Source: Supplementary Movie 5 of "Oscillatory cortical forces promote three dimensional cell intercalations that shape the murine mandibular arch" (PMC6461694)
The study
The authors image living, intact mouse embryos of about 19 to 21 somites and ask how the mandibular part of the first branchial arch, a core of mesenchyme covered by a single-layered epithelium, acquires its shape.

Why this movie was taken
It is part of the basic description of cells in the live arch. A 20 somite embryo, with no mutation stated, carries mTmG (cell membranes) and CAG::H2B-GFP (nuclei). It was filmed by light sheet microscopy. The single panel is a 3D rendering of the surface epithelium with part of the underlying mesenchyme. Membranes were segmented and appear blue-grey; green is presumably the H2B-GFP signal. Distal is to the lower left. Time points are 10 min apart; the printed clock, read as h:min:s, runs from 00:00:00 to 01:10:00. The scale bar value at lower left is not legible, and the small colour bar marked as time at lower right is not explained.

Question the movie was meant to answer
What do cell outlines and nuclei look like in the surface epithelium and the mesenchyme beneath it, and what do they do over time?

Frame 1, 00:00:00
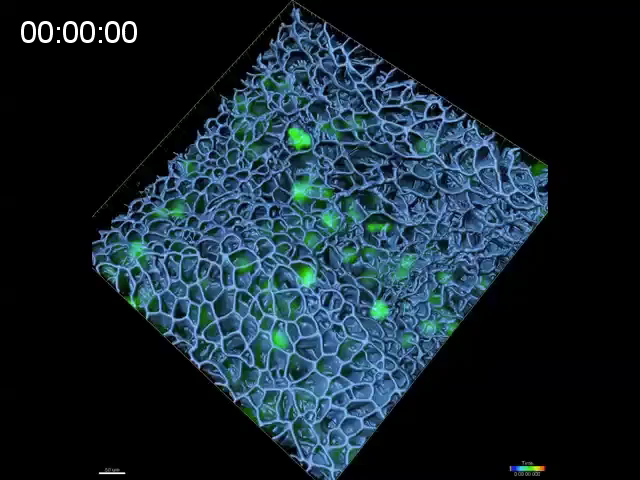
The mandibular arch at this stage is a bud of loosely packed mesenchyme, known from other work to come from neural crest and mesoderm, wrapped in a one-cell-thick epithelium. The epithelial cells adhere along their lateral membranes, and cortical actomyosin pulls on those junctions. The sheet can therefore hold its shape or remodel as cells divide, exchange neighbours and respond to the growing core. Mesenchymal cells have less continuous contacts and can rearrange in three dimensions. mTmG marks the membranes and H2B-GFP the chromatin, so the movie can follow cell shape, contacts and division together. The printed clock steps by 5 min although the stated interval is 10 min, so real durations may be twice those read from it.

At the start, the distal epithelium is a cohesive sheet: its cells form closed polygons, mostly meeting three at a junction, as expected of a tissue under tension, although a still image cannot measure force. Proximally the outlines become irregular and broken, probably where the rendering exposes mesenchyme or segmentation is incomplete. H2B-GFP is strong in only scattered nuclei. In other recordings of this arch the same reporter shows densely packed nuclei of unequal brightness, so the opaque membranes probably hide many here. Near mid-field, one large cell holds a short, straight bar of H2B-GFP across an otherwise dark interior, like a metaphase plate seen edge-on.

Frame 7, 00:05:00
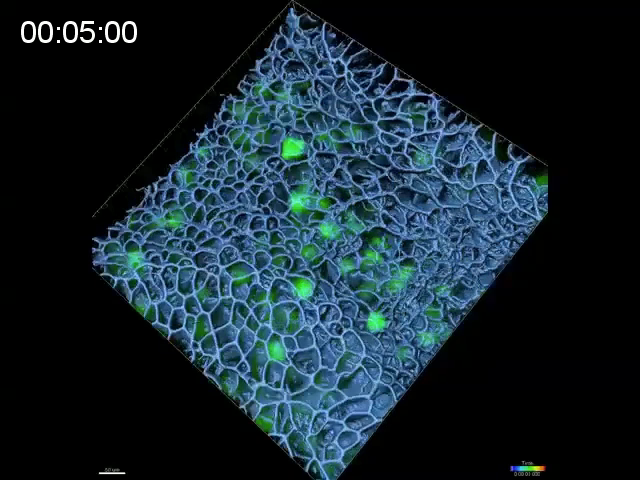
One cell near the middle of the field passes from a metaphase-like to an anaphase-like state. Its single H2B-GFP bar is gone, and two masses now lie on either side of where it was, along the axis perpendicular to it and nearly one bright-nucleus diameter apart, as expected if spindle microtubules have drawn the sister chromatids apart. Together they carry about as much H2B-GFP as the bar did, and a dim neighbouring nucleus is still visible beside the nearer mass. That makes a neighbour coming into view a weaker explanation. Whether the cell is epithelial or mesenchymal is uncertain because membranes here are broken.

Most of the brightest nuclei stay single, compact and in the same relative positions, which favours uneven reporter expression over mitosis, though a short interval cannot exclude it. The large proximal signal changes outline without clearly splitting.

The distal epithelium remains a closed polygonal sheet, within which one large cell changes from box-like to rounder. Cells and nuclei shift together, so this is probably growth or embryo drift rather than individual migration. Proximal outlines that appear or vanish are more safely read as segmentation changes than as junction remodelling.

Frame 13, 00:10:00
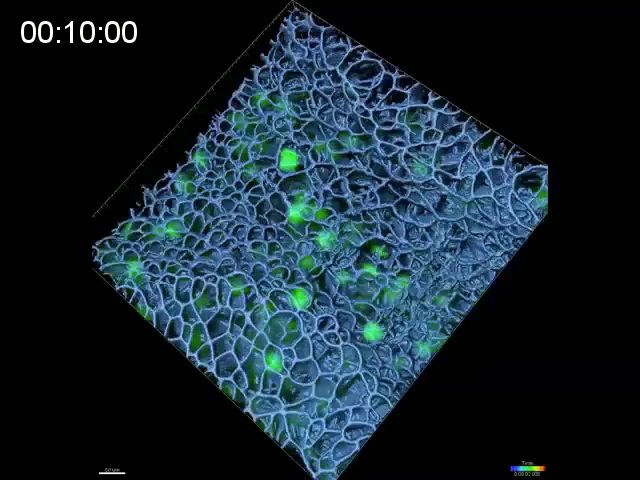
The cell that had entered anaphase carries on separating its chromatin. Its two H2B-GFP masses move from nearly one to slightly more than one bright-nucleus diameter apart. Both are elongated and turn the same way, staying roughly parallel, as sister plates would on a rotating spindle. Their combined signal is still close to that of the original bar, and the two are now nearly equal. No continuous new membrane can be traced between them, so cytokinesis is not shown, but a chance pair of neighbouring nuclei is now a weaker reading.

In the distal epithelium, the large cell seen before has become almost circular and its outline encloses about a third more area than at the start. Epithelial cells elsewhere round up like this for mitosis (PMC7132200), so it may be preparing to divide, although a cut through a wider level could look similar. Internal lines meet in a Y inside it, probably contacts between deeper cells.

The arch otherwise moves as one piece by roughly one small cell diameter, and distal cells mostly keep their neighbours, which fits whole-embryo drift, perhaps with some growth. The brightest nucleus is narrower but single. Proximal outlines that newly close probably reflect tissue depth or segmentation.

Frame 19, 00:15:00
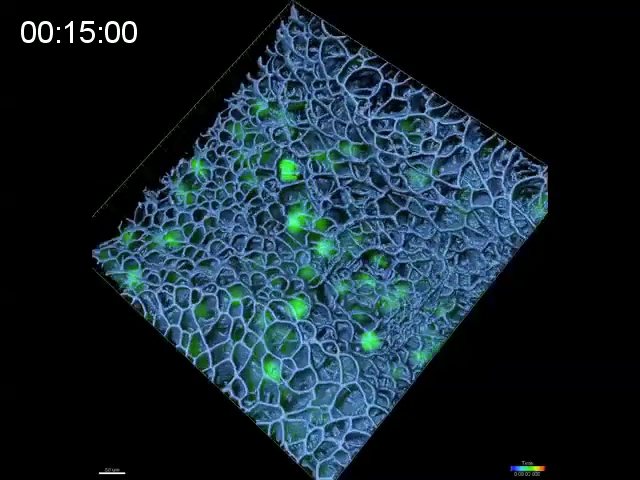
The two probable daughter chromatin masses near mid-field move farther apart, from slightly more than one to about one and a half bright-nucleus diameters. The nearer-distal one now presses against the edge of the cell space and the other sits within the dark pocket. This continued separation from a single bar over three steps is best explained by anaphase passing into telophase. A cleavage membrane still cannot be followed between them, because broken and overlapping contours fill the gap, so completion of cytokinesis stays inferred.

The large distal cell remains almost circular, with its internal lines and two H2B-GFP patches visible inside, and does not pinch. A held round shape is compatible with mitosis, but its chromatin does not form a clear plate, so the stage cannot be read.

Elsewhere the arch is still carried along as a unit. Bright nuclei in distal and proximal regions shift the same way by similar amounts, about half a large distal cell's diameter, and neighbouring outlines move with them. Proximally, more outlines close into polygons in a single step across many cells, so changed depth or segmentation is likelier than coordinated junction assembly.

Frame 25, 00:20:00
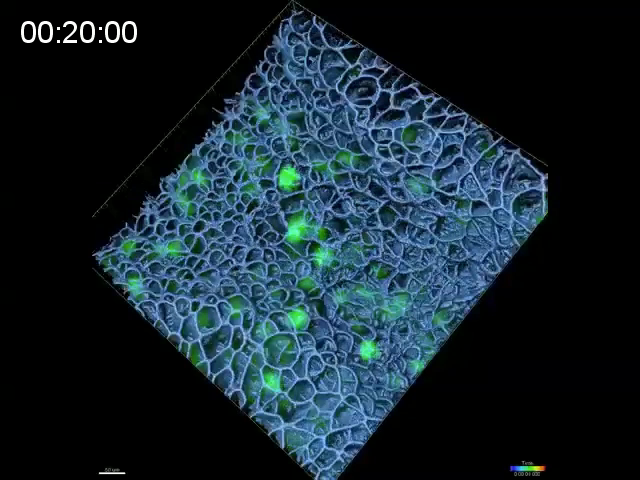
The probable daughter nuclei near mid-field lose their compact, bright look. The nearer-distal mass has spread into a dim patch beneath membranes, and the other is reduced to a smaller spot in its pocket, with the distance between them held. Decondensing chromatin after telophase would look like this, but so would nuclei sinking below the rendered surface, since membranes now cover the area.

The large distal cell is still almost circular and unfurrowed, four steps after it began to round. The arch around it moves as one piece: bright nuclei from distal to proximal shift the same way by similar amounts, and most distal polygons keep their neighbours. Junction exchange in this patch is therefore rare or slower than the time filmed so far.

The brightest H2B-GFP nucleus now looks rounder after seeming narrower earlier, a fluctuation rather than progress through mitosis. Farther proximally, a large rounded cell outline has become clear around an off-centre, dim nucleus. Cells do round up for mitosis, but this chromatin is not visibly condensed, and many nearby outlines sharpened at the same step, so a change in depth or segmentation is likelier.

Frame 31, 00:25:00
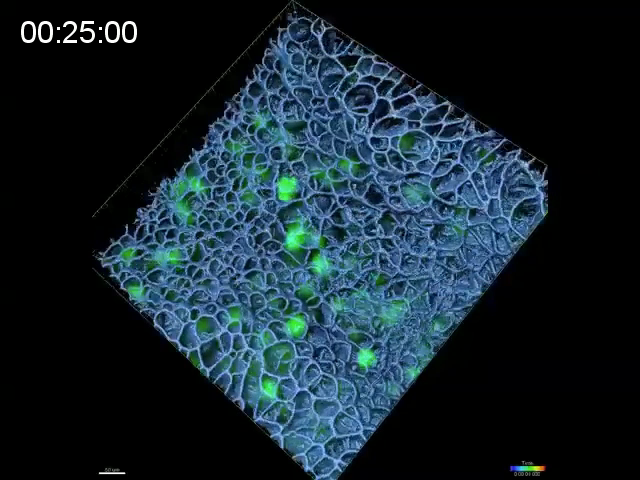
The large round distal cell begins to lose its circular shape. Its edge has bent inward on one side, next to the corner of a neighbouring cell, and the bend lies level with the gap between its two H2B-GFP patches. This could be the start of a cleavage furrow, which often forms first on one side, or the neighbour could simply be pushing in; a single step cannot tell these apart.

Otherwise the arch continues to move as one piece, with no neighbour exchange. Bright nuclei from the distal edge to the proximal region all shift the same way by somewhat less than one small cell diameter, and the outlines around them follow. Drift still explains this best; slow growth could be hidden beneath it.

The large rounded proximal cell argues against mitotic rounding. Its outline is unchanged and its H2B-GFP remains dim, diffuse and off to one side, as in an interphase nucleus, whereas a metaphase cell would show a compact, usually central plate. It may simply be a large cell, or one cut at its widest level. The brightest nucleus nearby now looks squarer, with a slight notch, but it has not lengthened or separated into two, so it is not evidence of anaphase.

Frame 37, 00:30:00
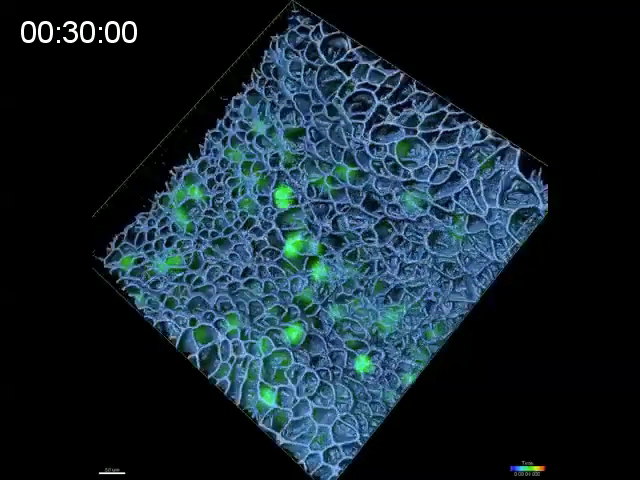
The large distal cell is now probably dividing. The inward bend seen on one side has deepened into a cleft that enters the cell between its two H2B-GFP patches, which now lie in separate halves. Actomyosin contraction at a cleavage furrow would do this after mitotic rounding. The patches have kept the same spacing throughout, so the chromatin does not show anaphase movement directly, and deeper contours still overlie the cell.

The arch around it keeps drifting as one piece. Bright nuclei from the distal edge to mid-field move in broadly the same direction by up to about half a nuclear diameter while keeping nearly the same spacing. Proximal tissue follows slightly less far. Such a small difference could come from tissue tilt or uneven growth, and is too small to show either.

The brightest nucleus, squarer and notched before, is round again. A thin dim line crosses it, but the two parts have not separated, so its chromatin is not undergoing anaphase; an overlying membrane, or two touching nuclei, could make the line. The large proximal cell keeps its round outline and dim, off-centre nucleus, again as in interphase.

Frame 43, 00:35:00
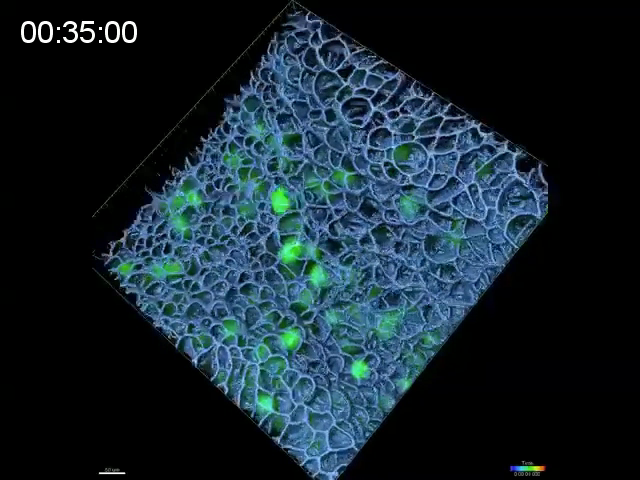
A boundary now spans most of the dividing distal cell. A membrane runs from the cleft toward the opposite edge, leaving a rounded half and a more angular half, with H2B-GFP in each. A neighbour's corner sits in the cleft, as happens when the junction between new daughters forms against surrounding cells. Since the boundary grew from the cleft over successive steps in one rounded cell, cytokinesis explains it better than a sudden change of segmentation, although rendering cannot be fully excluded.

The arch keeps drifting as one piece, without clear neighbour exchange. Nuclei from the distal edge to the proximal region all move the same way by about a third of a nuclear diameter.

The brightest nucleus has become narrower and slightly elongated, yet remains one H2B-GFP mass with the thin line still crossing it. A nucleus being deformed or turned within crowded tissue, or viewed at another depth, fits better than anaphase. The large round proximal cell keeps its off-centre, dim nucleus. Between the distal edge and mid-field, many small cells show fuller outlines at once, which favours segmentation or rendered depth over new junctions. Another large distal cell loses its clear outline beside the cropped edge, probably for the same reason.

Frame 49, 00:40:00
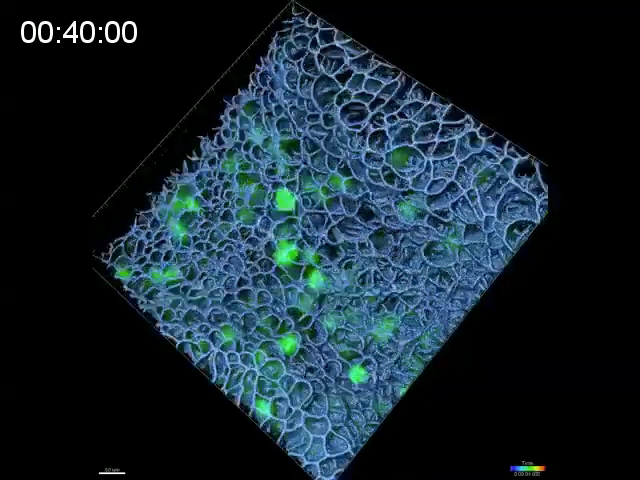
The distal cell that rounded and furrowed now forms two compartments, one rounded and one angular, with a nearly complete membrane between them. The rounded one contains a clear H2B-GFP nucleus; H2B-GFP in the other is dimmer and broken up by overlying lines. The parent can thus be traced to two probable daughters, which remain neighbours within the sheet.

The arch keeps drifting as one piece, but the brightest nucleus departs from it. Most nuclei, distal and proximal, shift the same way by about a third of a nuclear diameter, whereas this one shifts sideways and lags. Its nearest bright neighbour goes slightly the other way, so the pair's alignment changes. The nucleus could have moved within its cell, or the cells could have shifted locally. However, its H2B-GFP has also become broad and square with straight edges, and the thin line across it has gone. Since it has alternated between narrow and square before, a change in how much of it is rendered is at least as likely. It remains one mass, so it shows no anaphase.

The large proximal cell travels with its surroundings, its nucleus still dim and off-centre. Its outline is less complete, as are many mid-field outlines, which fits depth or segmentation better than cells breaking contact.

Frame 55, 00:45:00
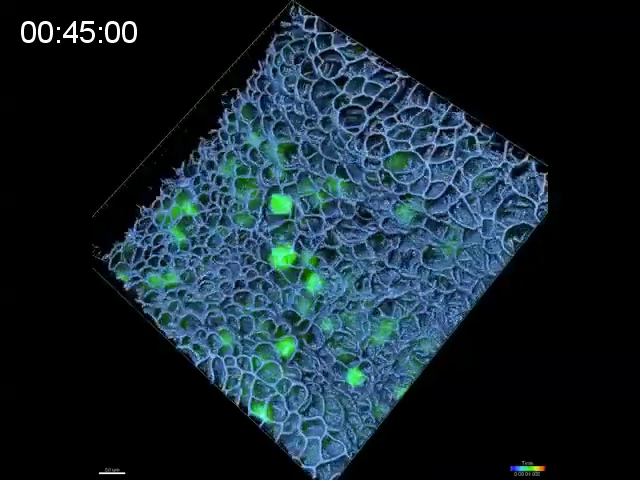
The two probable daughters in the distal epithelium are now both closed cells, separated by a continuous membrane that meets neighbouring junctions at either end. The rounded one still has broad H2B-GFP; the other's is faint. The sheet has therefore taken in a division without opening a gap.

The arch carries on drifting as one piece, and the brightest nucleus has rejoined it. This nucleus and its bright neighbour now shift together by about a quarter of a nuclear diameter, matched by nuclei distally and by the large proximal cell. Its earlier sideways step therefore did not continue, which weakens the idea of local cell movement.

The neighbour's H2B-GFP has now also gained a straight upper edge, like the brightest nucleus. Chromatin has no reason to adopt parallel, box-like edges in two separate cells, so limited rendering resolution or clipping is the likelier cause. Both nuclei remain undivided, with no widening gap.

The large proximal cell keeps its dim, off-centre nucleus after 25 minutes in clear view, longer than many mitoses last, again favouring interphase. Its lower outline is less continuous, but neighbouring polygons remain in place, so the rendered depth has probably changed rather than its contacts. No neighbour exchange is evident.

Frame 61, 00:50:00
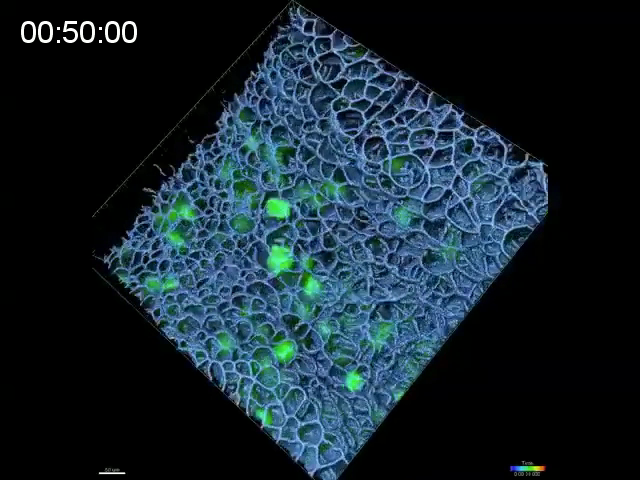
The arch keeps drifting as one piece, with no completed division and no clear neighbour exchange. Most bright nuclei, from distal to proximal, move the same way by about a quarter of a nuclear diameter, and the outlines around them follow. One bright distal nucleus has lost much of its H2B-GFP, but it lies against the cropped edge, so drift is probably carrying it out of the rendered tissue; nothing shows death or reporter loss.

The large proximal cell again has a nearly complete outline, supporting the earlier view that its contacts were never lost. Its dim H2B-GFP covers less area and stays off-centre, while curved lines now cross the interior. No furrow narrows the cell and no second chromatin mass appears, so overlapping deeper membranes are likelier than cytokinesis.

Many mid-field outlines close at once, again fitting rendered depth or segmentation better than junction assembly. The two brightest nuclei remain undivided and box-edged.

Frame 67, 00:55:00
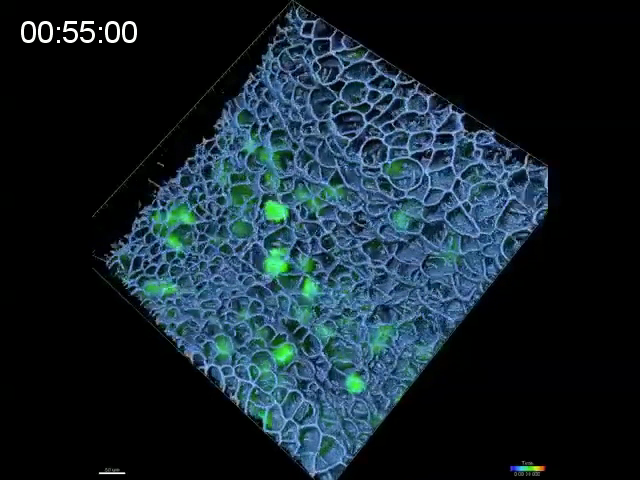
The arch keeps drifting as one piece, and no cell completes a division. Nuclei from the distal edge to the proximal region move the same way by roughly a fifth of a nuclear diameter, and most surrounding polygons keep their neighbours.

Near the distal edge, two adjacent H2B-GFP spots now form one elongated streak. Daughter nuclei would normally stay apart after anaphase, so two neighbouring nuclei overlapping in this view is likelier. The more distal of the two brightest nuclei now has a narrower upper part and a broader lower part, but no gap separates them. This could be two touching nuclei or another change in rendering, and does not establish anaphase.

The large proximal cell's outline is closed, but the dim H2B-GFP now straddles its border. That nucleus may belong to a deeper or adjacent cell, so my earlier use of it to place this cell in interphase was too confident. The cell still shows no furrow.

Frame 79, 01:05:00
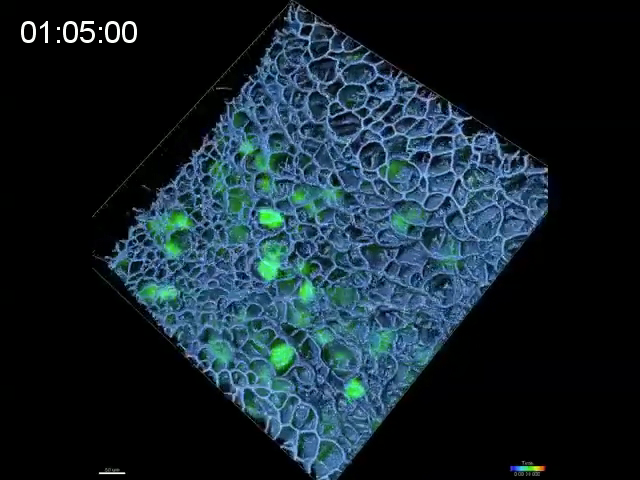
The two-part H2B-GFP signal at mid-field now looks more like two touching or overlapping nuclei than a dividing one. Its upper part has broadened and dimmed while the lower stays bright, with no clear gap between them. Sister chromatin sets should start nearly equal in H2B-GFP, so unequal expression or depth is likelier than anaphase. The brightest nucleus beside it has flattened but remains single. The streak near the distal edge has resolved into two adjacent spots again, as expected if neighbouring nuclei had only overlapped.

Toward the distal end, a large rounded cell outline has become clear around dim, diffuse H2B-GFP. This resembles interphase chromatin, so the cell has probably come into the rendered depth rather than rounded for mitosis.

The arch still drifts slightly. The mid-field nuclei also step sideways by about a quarter of a nuclear diameter, more than most others, but this is too small to show migration. Most distal polygons persist, without clear neighbour exchange.

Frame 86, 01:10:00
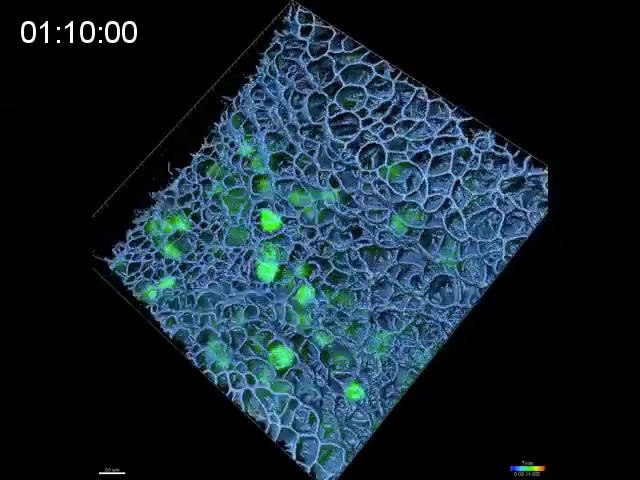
The arch ends the movie with its tissue intact, having shown two probable divisions. Near mid-field an H2B-GFP bar separated into two masses between 00:00:00 and 00:15:00, and in the distal epithelium a rounded cell was split by a membrane between 00:25:00 and 00:45:00. The first showed the chromatin without the cleavage membrane, the second the membrane without clear chromosome movement, so neither is complete on both counts. No new division is evident now.

The last drift is small: most bright mid-field and distal nuclei shift the same way by at most about a quarter of a nuclear diameter, while the proximal polygons barely move and keep their neighbours. The two-part mid-field H2B-GFP signal still has a dim and a bright part at similar spacing, supporting two unequally labelled nuclei. The brightest nucleus beside it is compact again, so its flattening was no step toward anaphase. At the distal edge, one nucleus of the adjacent pair moves against the drift, tilting their axis. Local rearrangement or a change in depth could do this. The rounded distal outline seen last time has faded, fitting depth rather than mitosis.

With many nuclei hidden, two events cannot give a proliferation rate.

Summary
The mandibular arch is a bud of mesenchyme under a single-layered epithelium. Adhesion and, from work in other epithelia, actomyosin tension at cell junctions let such a sheet keep its shape while cells divide, exchange neighbours or yield to the growing core.

Here the tissue mainly held its arrangement while at least two cells probably divided. Near mid-field, an H2B-GFP bar at 00:00:00 gave way to two roughly parallel masses at 00:05:00. They moved apart until 00:15:00 while their combined signal stayed about constant, as in anaphase, then faded. In the distal epithelium, one cell rounded up and enclosed about a third more area by 00:10:00, was indented from 00:25:00, and was split into two closed neighbours by 00:45:00, as in cytokinesis.

Distal cells otherwise kept closed polygons and recognisable neighbours while in view. Nuclei from distal to proximal travelled together, and this movement slowed steadily to about a sixth of its first rate, so the embryo probably settled in its mount; slow growth remains possible. Other outlines often appeared or vanished across many cells at once, and some bright nuclei became box-edged, which indicates changed segmentation, depth or rendering. The printed clock steps by 5 min but the stated interval is 10 min, so all durations may be twice as long.

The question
The movie answers partly. It shows outlines well: the distal epithelium is a sheet of closed polygons, mostly with three-way junctions (00:00:00, 00:15:00), and proximal outlines become more complete later (00:35:00 to 01:10:00). Nuclei are seen only in part. Over time, cells and nuclei mostly move as one piece, individual cells probably divide within it, and no neighbour exchange is confirmed. Mesenchyme is not clearly answered: beneath mid-field and proximal regions, deeper cells cannot be told reliably from epithelium. Small local nuclear shifts (00:40:00, 01:05:00, 01:10:00) could be movement or rendering. Related work from this group describes cell intercalation in the middle of the arch and a lack of it distally (PMC7327709); this view is too short and too superficial to test that.

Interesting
1. The two probable divisions complement each other: the mid-field one shows chromatin separating, the distal one shows rounding and a new boundary. Confidence is fairly high for the first and moderate for the second, because its two H2B-GFP patches kept the same spacing throughout and deeper contours overlay it. Raw optical sections at 1 to 2 min intervals would confirm both and show the division plane.

2. Large distal polygons adjoin much smaller mid-field outlines at 00:00:00, and the transition travels with the tissue. It could mark epithelial regions differing in cell height, tension or proliferation, or mesenchyme exposed beside epithelium. Confidence is moderate for the pattern, low for its cause. E-cadherin staining with optical sections would identify the layer; laser ablation would then compare tension.

3. Some large round proximal outlines persist, one from 00:10:00 to 01:10:00, unlike the round distal cell that was split. That is long for normal mitosis, so these may be large interphase cells, delayed mitoses or overlapping contours. Confidence is low to moderate. Raw optical sections and phospho-histone H3 would distinguish them.

4. Several nuclei stay far brighter than their neighbours throughout. In other recordings of this arch the same reporter shows densely packed nuclei at unequal levels, so variable expression plus opaque membranes hiding other nuclei is likeliest; DNA content or dying cells could contribute. Confidence in persistence is fairly high, in cause low. DNA staining, cleaved caspase-3 and depth-corrected GFP measurements would test this.

